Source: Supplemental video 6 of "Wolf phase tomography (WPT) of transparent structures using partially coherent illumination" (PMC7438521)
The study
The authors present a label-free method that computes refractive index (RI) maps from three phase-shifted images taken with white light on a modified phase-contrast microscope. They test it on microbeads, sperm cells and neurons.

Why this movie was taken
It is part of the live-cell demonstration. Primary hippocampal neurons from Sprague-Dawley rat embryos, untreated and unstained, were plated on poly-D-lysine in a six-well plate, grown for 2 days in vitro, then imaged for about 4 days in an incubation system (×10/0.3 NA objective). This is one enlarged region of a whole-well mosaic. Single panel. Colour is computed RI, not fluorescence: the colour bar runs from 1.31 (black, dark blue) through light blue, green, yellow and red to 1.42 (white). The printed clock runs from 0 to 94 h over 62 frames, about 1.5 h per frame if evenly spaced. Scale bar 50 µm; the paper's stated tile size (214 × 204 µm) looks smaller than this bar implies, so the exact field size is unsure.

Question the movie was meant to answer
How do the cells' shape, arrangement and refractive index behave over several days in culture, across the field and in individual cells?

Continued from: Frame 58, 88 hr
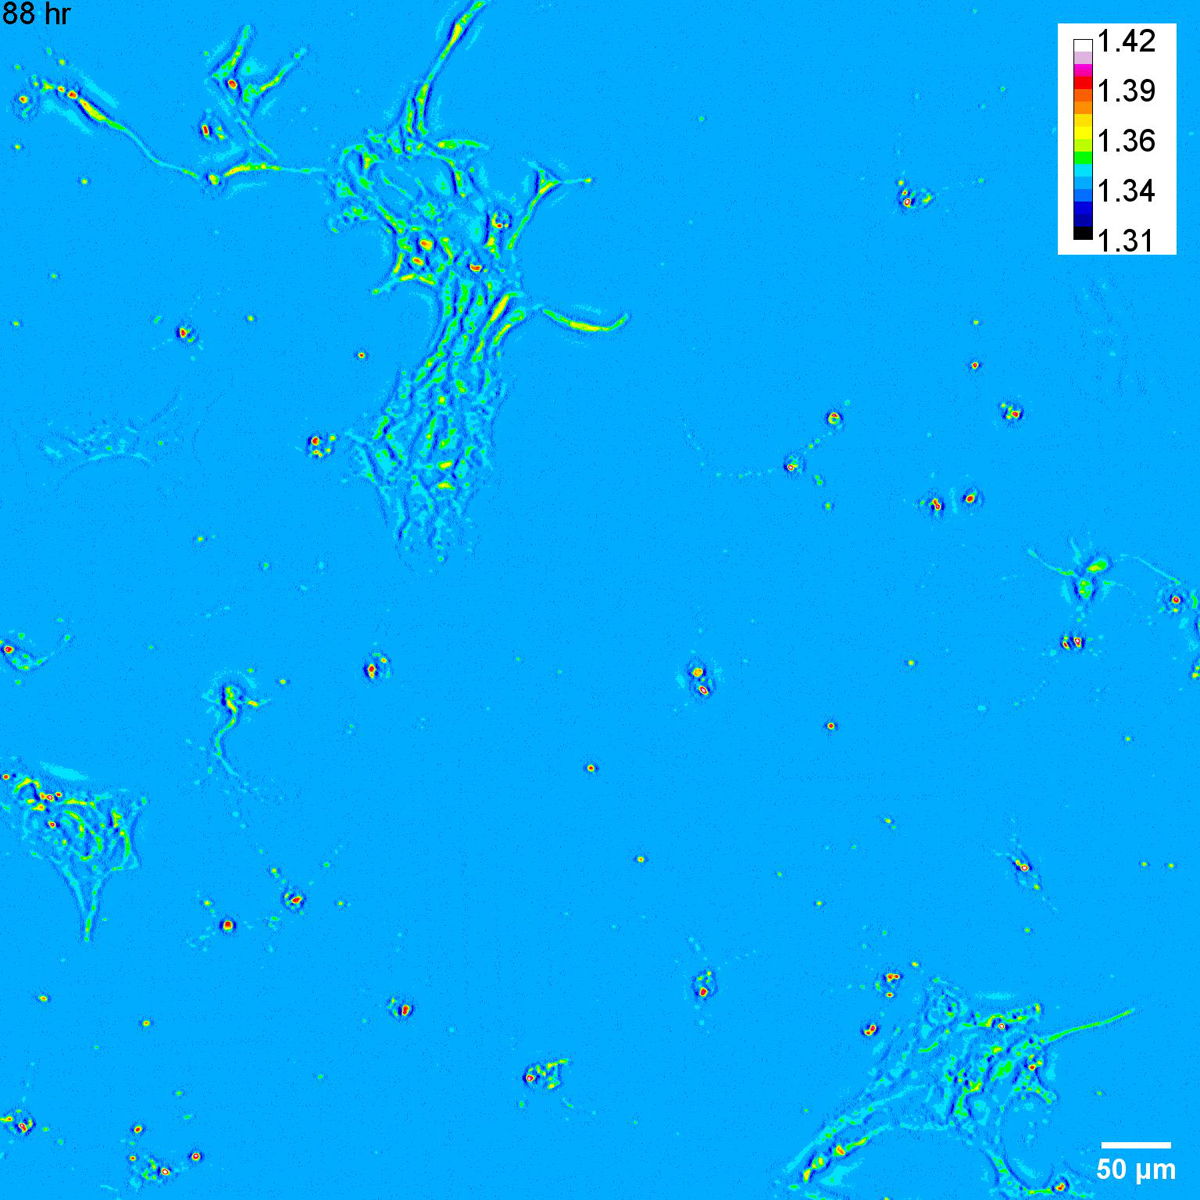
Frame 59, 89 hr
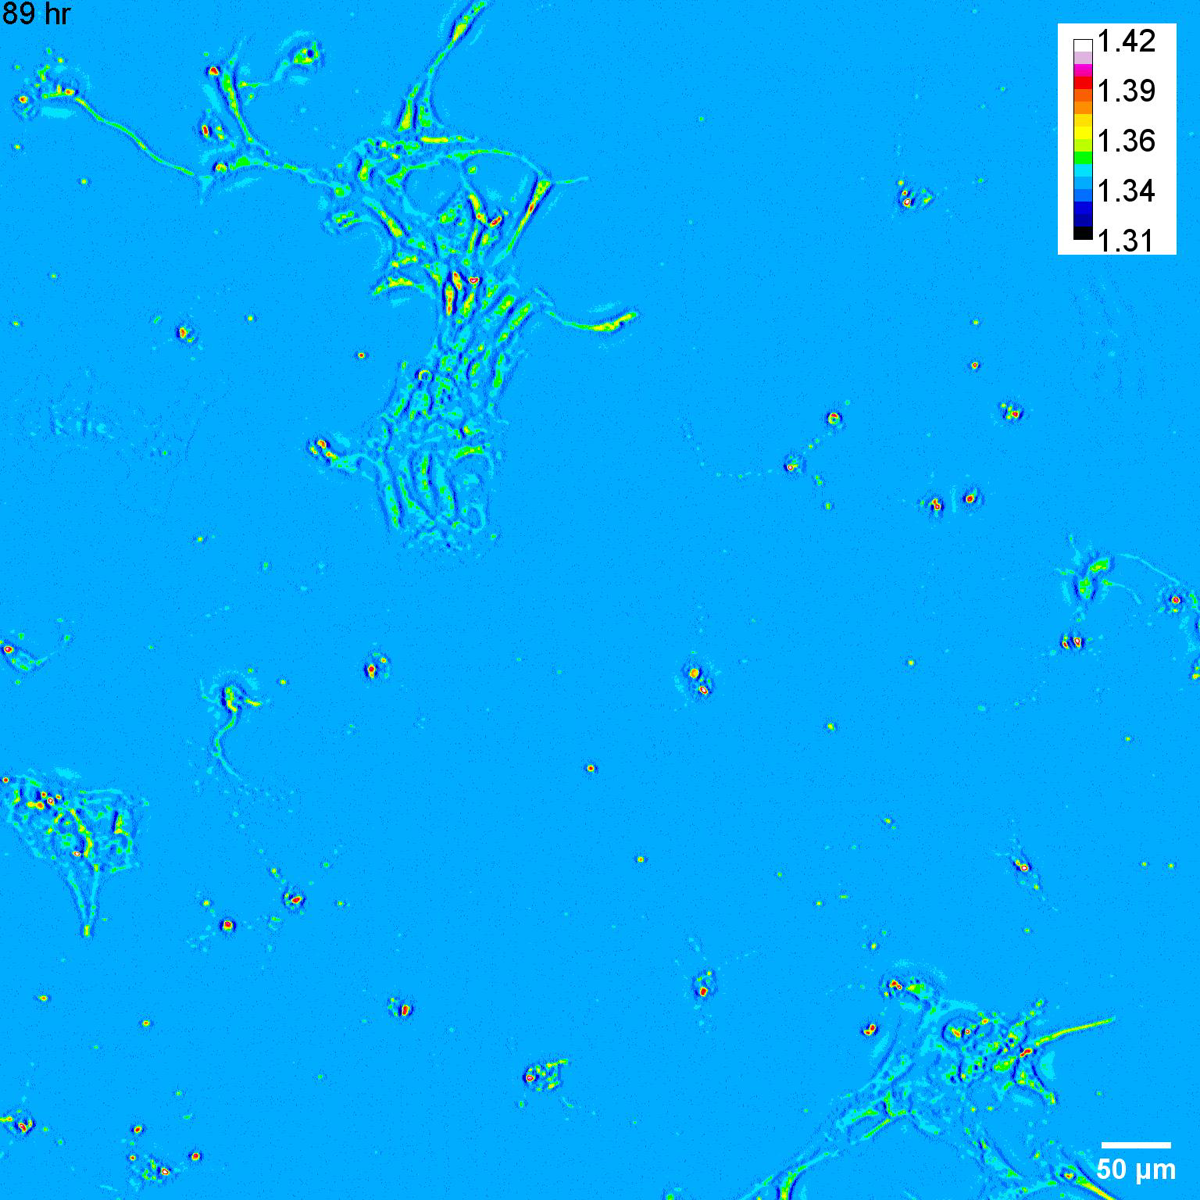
The probable glia and progenitors are now pulling their sheets into strands, so spreading and contraction are alternating. In the upper-centre sheet, gaps open between cells and an arched strand remains linked to the upper-right cell, which reads denser, reaching about 1.38-1.39. Probably actomyosin tension is gathering cytoplasm as weaker adhesions release. The lower margin retreats about 10 µm while its cells line up in parallel, and the broad leftward contact with the dead neuron narrows to a bridge. The remains shift about 6 µm as this happens, after many hours almost still, so the bridge is probably tugging.

The pair of dense bodies near the sheet's left side is gone, leaving elongated cells. This is compatible with daughters flattening, but dense bodies now lie about 30 µm away at the waist, so movement is possible. The dense core of the ring-like cell persists, leaving its fate open.

The lower-right sheet also thins into strands, yet re-extends its left arm beyond the field. A dead neuron that its upper edge now touches likewise shifts about 6 µm, whereas collapsed neurons out of reach of living cells remain inert. The pale left cell spreads until barely distinguishable from the medium.

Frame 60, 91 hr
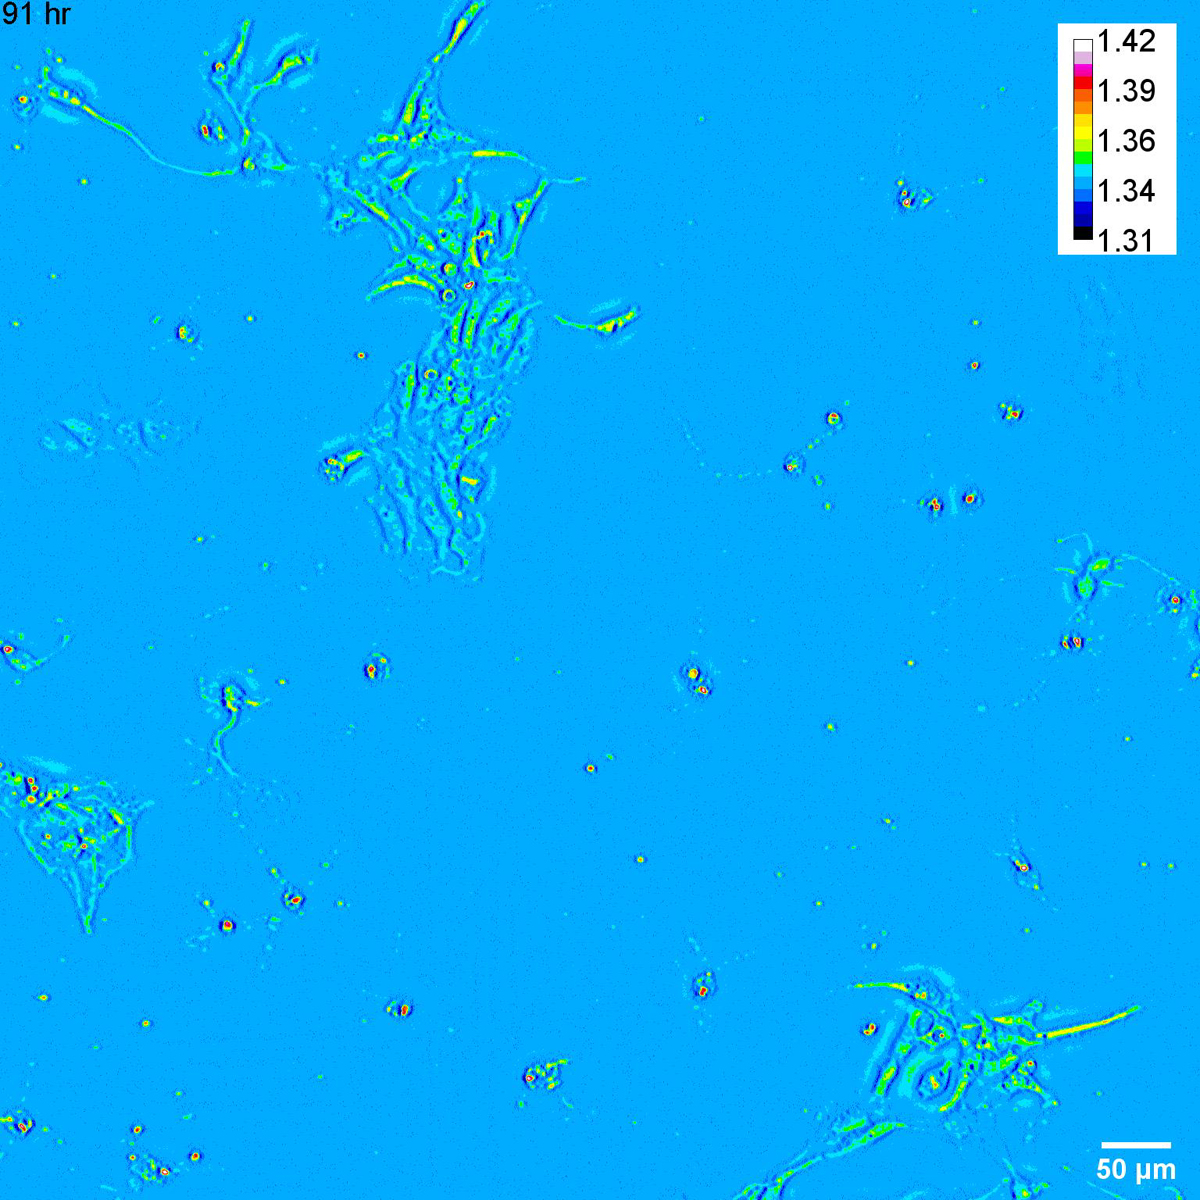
The probable glia and progenitors are re-spreading after their contraction, while some dividing candidates round up. The upper-centre sheet's lower margin advances about 15-20 µm, and the upper-right cell drops from about 1.38-1.39 to nearer 1.36, so its densification was transient, probably tension relaxing. The waist's dense bodies give way mostly to paler cells; two ring-like spheres beside them could be vacuoles or dying cells. At the sheet's lower right, a rounded cell now carries a short central bar, resembling a metaphase plate.

The dead neuron's remains shift about 10 µm toward the sheet as their bridge shortens and thickens. This favours tugging, though engulfment is not shown. A second dead neuron, nudged as the lower-right sheet reached it, is no longer at its site, which an arched cell edge now covers. The side-branch spindle's tether no longer visibly reaches the sheet, so this cell may have detached.

The lower-right sheet gathers around a rounded cell as its lower links fade, yet its right arm lengthens about 20 µm and a compact upper-left cell elongates. The pale left cell draws into two adjoining patches; whether it divided is unclear. Collapsed neurons out of reach of the sheets stay inert.

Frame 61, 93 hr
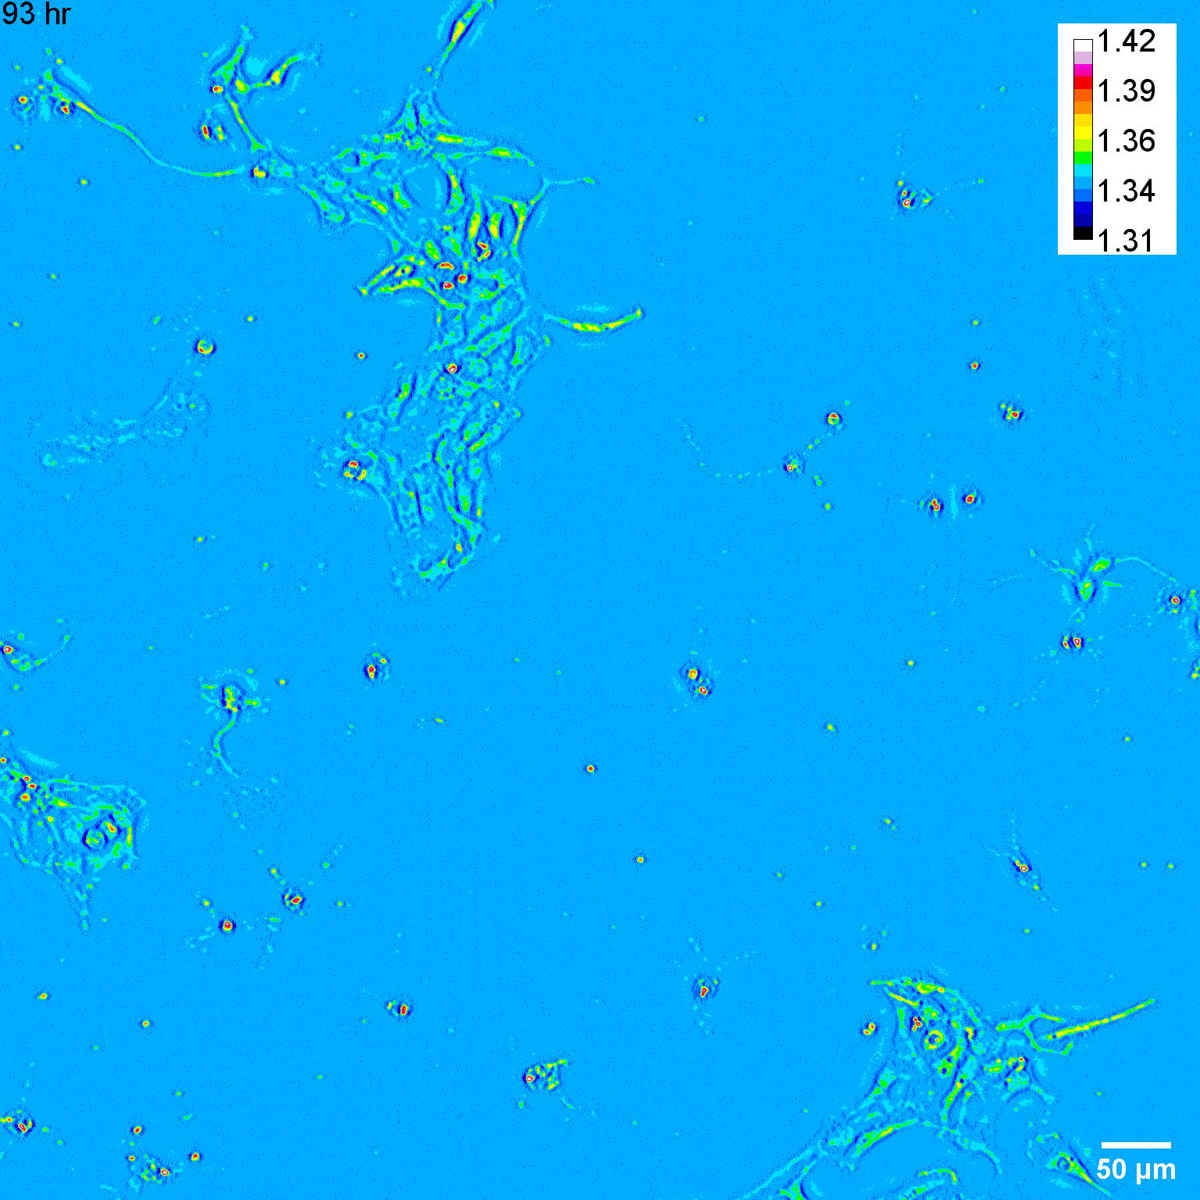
The probable glia and progenitors are rejoining into continuous sheets, and they appear to drag dead material with them. The upper-centre cell that carried a central bar is no longer rounded. Elongated cells fill its place without condensed fragments, which supports a completed division, though I did not see the daughters separate.

The dead neuron's remains move another 15 µm or so, and the sheet now surrounds them, so engulfment is more plausible but uptake is still unproven. At left, the pale cell's two patches become one band, arguing against division. The band stretches toward neuronal remains that have also shifted about 15-20 µm, possibly through adhesive pulling.

The waist's ring-like spheres give way to compact cores near 1.39 or higher, favouring dying cells or debris over vacuoles. The side-branch spindle's tether reaches the sheet again, so my suggested detachment was probably wrong or only brief.

The lower-right sheet regains lower links while its left arm retracts about 15 µm. In the lower-left cluster, a rounded cell with a dense core could be in mitosis or dying.

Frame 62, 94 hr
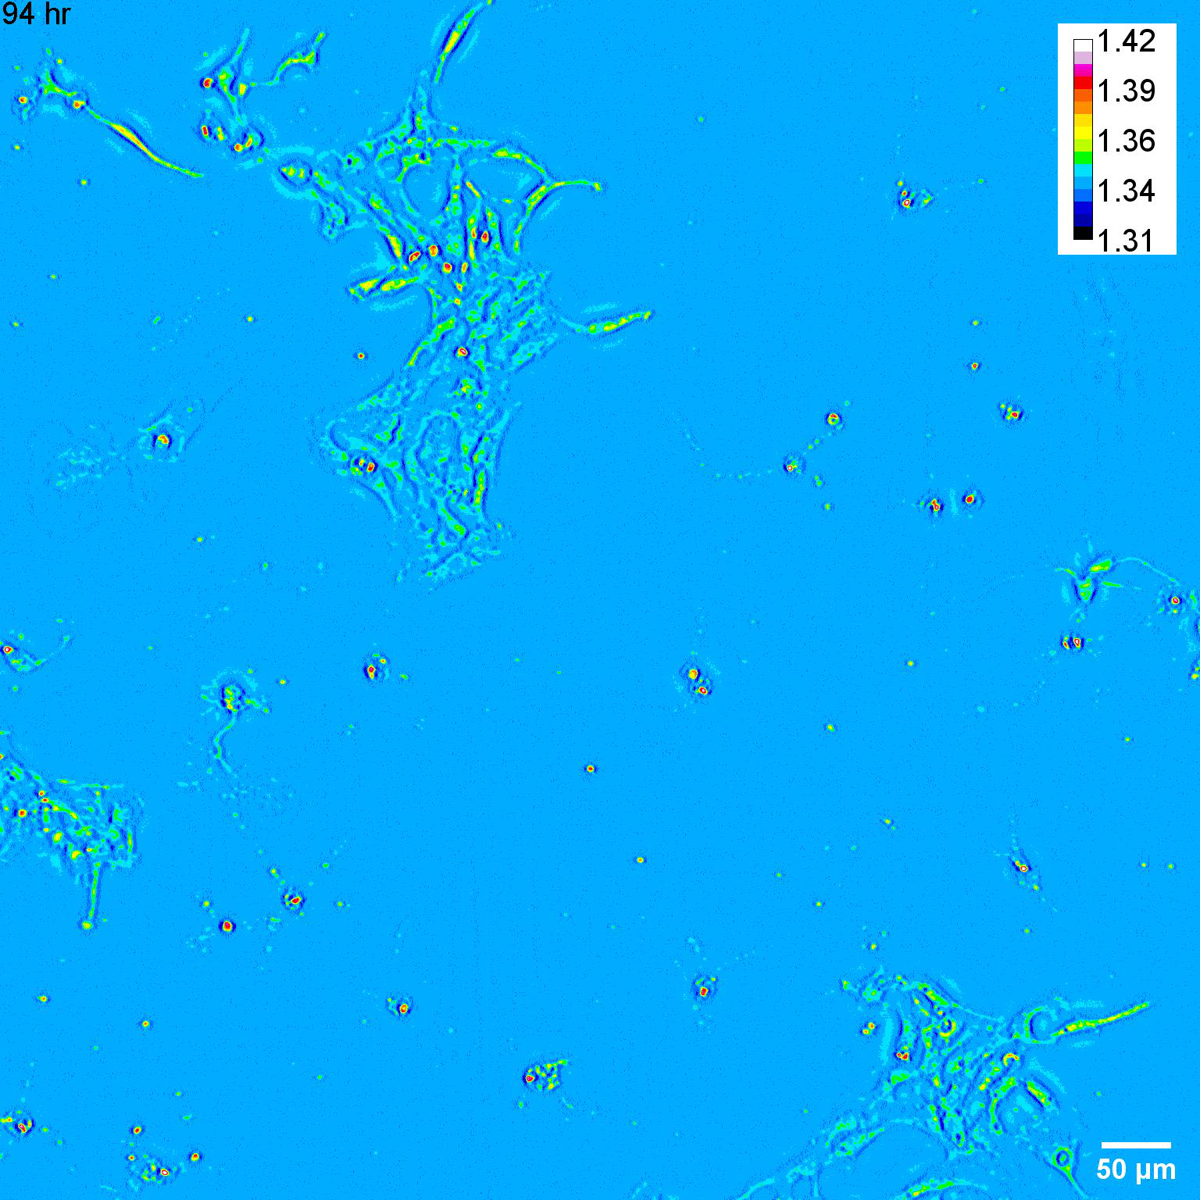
The probable glia and progenitors keep remodelling their sheets and drawing in dead neuronal material. At left, a condensed neuronal remnant shifts about 70 µm and now lies within the pale cell's flattened cytoplasm. Remnants that no living cell touches have moved less than about 3 µm in a day, so simple drift is unlikely and adhesive pulling or carriage is favoured; uptake remains unproven. The upper-centre sheet spreads beyond the other remnant, which moves about 13 µm further in, while dense cores at its waist rearrange, probably carried by moving cells.

At top left, the long link to the sheet breaks. A dense spindle body appears about 40 µm along it, as if a cell body had migrated into its leading process.

The lower-left rounded cell is replaced by flatter cells without obvious fragments, favouring mitosis over death, though no daughters are resolved. At the upper-centre sheet's upper left, a newly rounded cell holds two parallel dense plates, which resembles early anaphase; another rounded cell at the lower-right sheet's edge remains ambiguous.

The movie ends with most isolated neurons collapsed and mainly motile, proliferating, probably non-neuronal sheets persisting.

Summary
Dissociated hippocampal neurons rebuilt polarity on an adhesive coating, but most then died while a second, dividing population, probably glia or progenitors, took over. Rounded somata sprouted neurites by 4-6 h, and some kept one process for many hours: one near the top reached about 185 µm by 34 h, touched neighbouring cells and branched; another reached about 180 µm by 37 h and stayed traceable, thinning and re-thickening on one bent course, until its neuron died at 57 h. Shorter neurites came and went. From about 46 h, and as a wave at 49-66 h, neurons collapsed into cores near 1.38-1.39 or higher with beaded neurites. A few survived to 94 h, including the right-hand pair.

Cells divided throughout. A lower-right cell passed from a metaphase-like bar to two bodies at 0-3 h. The single upper-centre cell became two at 23 h, both held metaphase-like bars at 43 h, and further bars appeared at 58, 71, 83 and 91 h, as it grew into a cluster, a strand joined to a dividing group above (71-75 h), and a broad sheet (86-94 h). Division, spreading and recruitment of neighbours all contributed. Sheets alternated spreading with contraction and moved dead remnants.

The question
The movie answers it partly. Shape and arrangement are clear: scattered round cells (0 h) become branched neurons (49 h), then mostly dead neurons beside expanding sheets (75-94 h). Refractive index changes are clear in direction: somata rise from about 1.35-1.36 toward 1.36 as they differentiate, dividing cells show a brief dense bar, dying cores reach 1.38-1.39 or more, and spreading cells approach the medium's 1.34. These values are read by eye, and halos, thickness and focus could bias them, so falling index need not mean lost mass, and a faded neurite need not be lost. Cell identity, synapses and cause of death are unresolved, and daughters can be followed only in the small early groups. Distances depend on the printed scale bar, which is itself uncertain.

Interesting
1. Isolated neurons died close together in time while most sheets survived. Low-density neurons are known to die within days for lack of paracrine support [PMC4102532], but cell type, medium or light stress could also explain it. I am confident of the deaths, not the cause. Vary plating density, add glia-conditioned medium, include unilluminated wells and use a caspase reporter.

2. Sister cells stayed nearly in step: two related groups divided at about 21-23 h and again at 41-43 h, and one showed new bars at 58 h, giving cycles of roughly 15-20 h. A lower-left round cell instead gave two cells that both grew neurites, perhaps a neuron-producing division as described for hippocampal progenitors [PMC3179506]. I am confident of the divisions, less so of fates. Image a cell-cycle reporter, then stain for nestin, GFAP and a neuronal marker.

3. Neuronal remnants moved when living cells reached them, one by about 70 µm between 93 and 94 h, while untouched remnants moved less than about 3 µm in a day. Pulling or carriage is therefore likely, with moderate confidence; uptake is unproven. Label remnants with a pH-sensitive dye, image faster, block actin and stain afterwards for GFAP, nestin and Iba1.

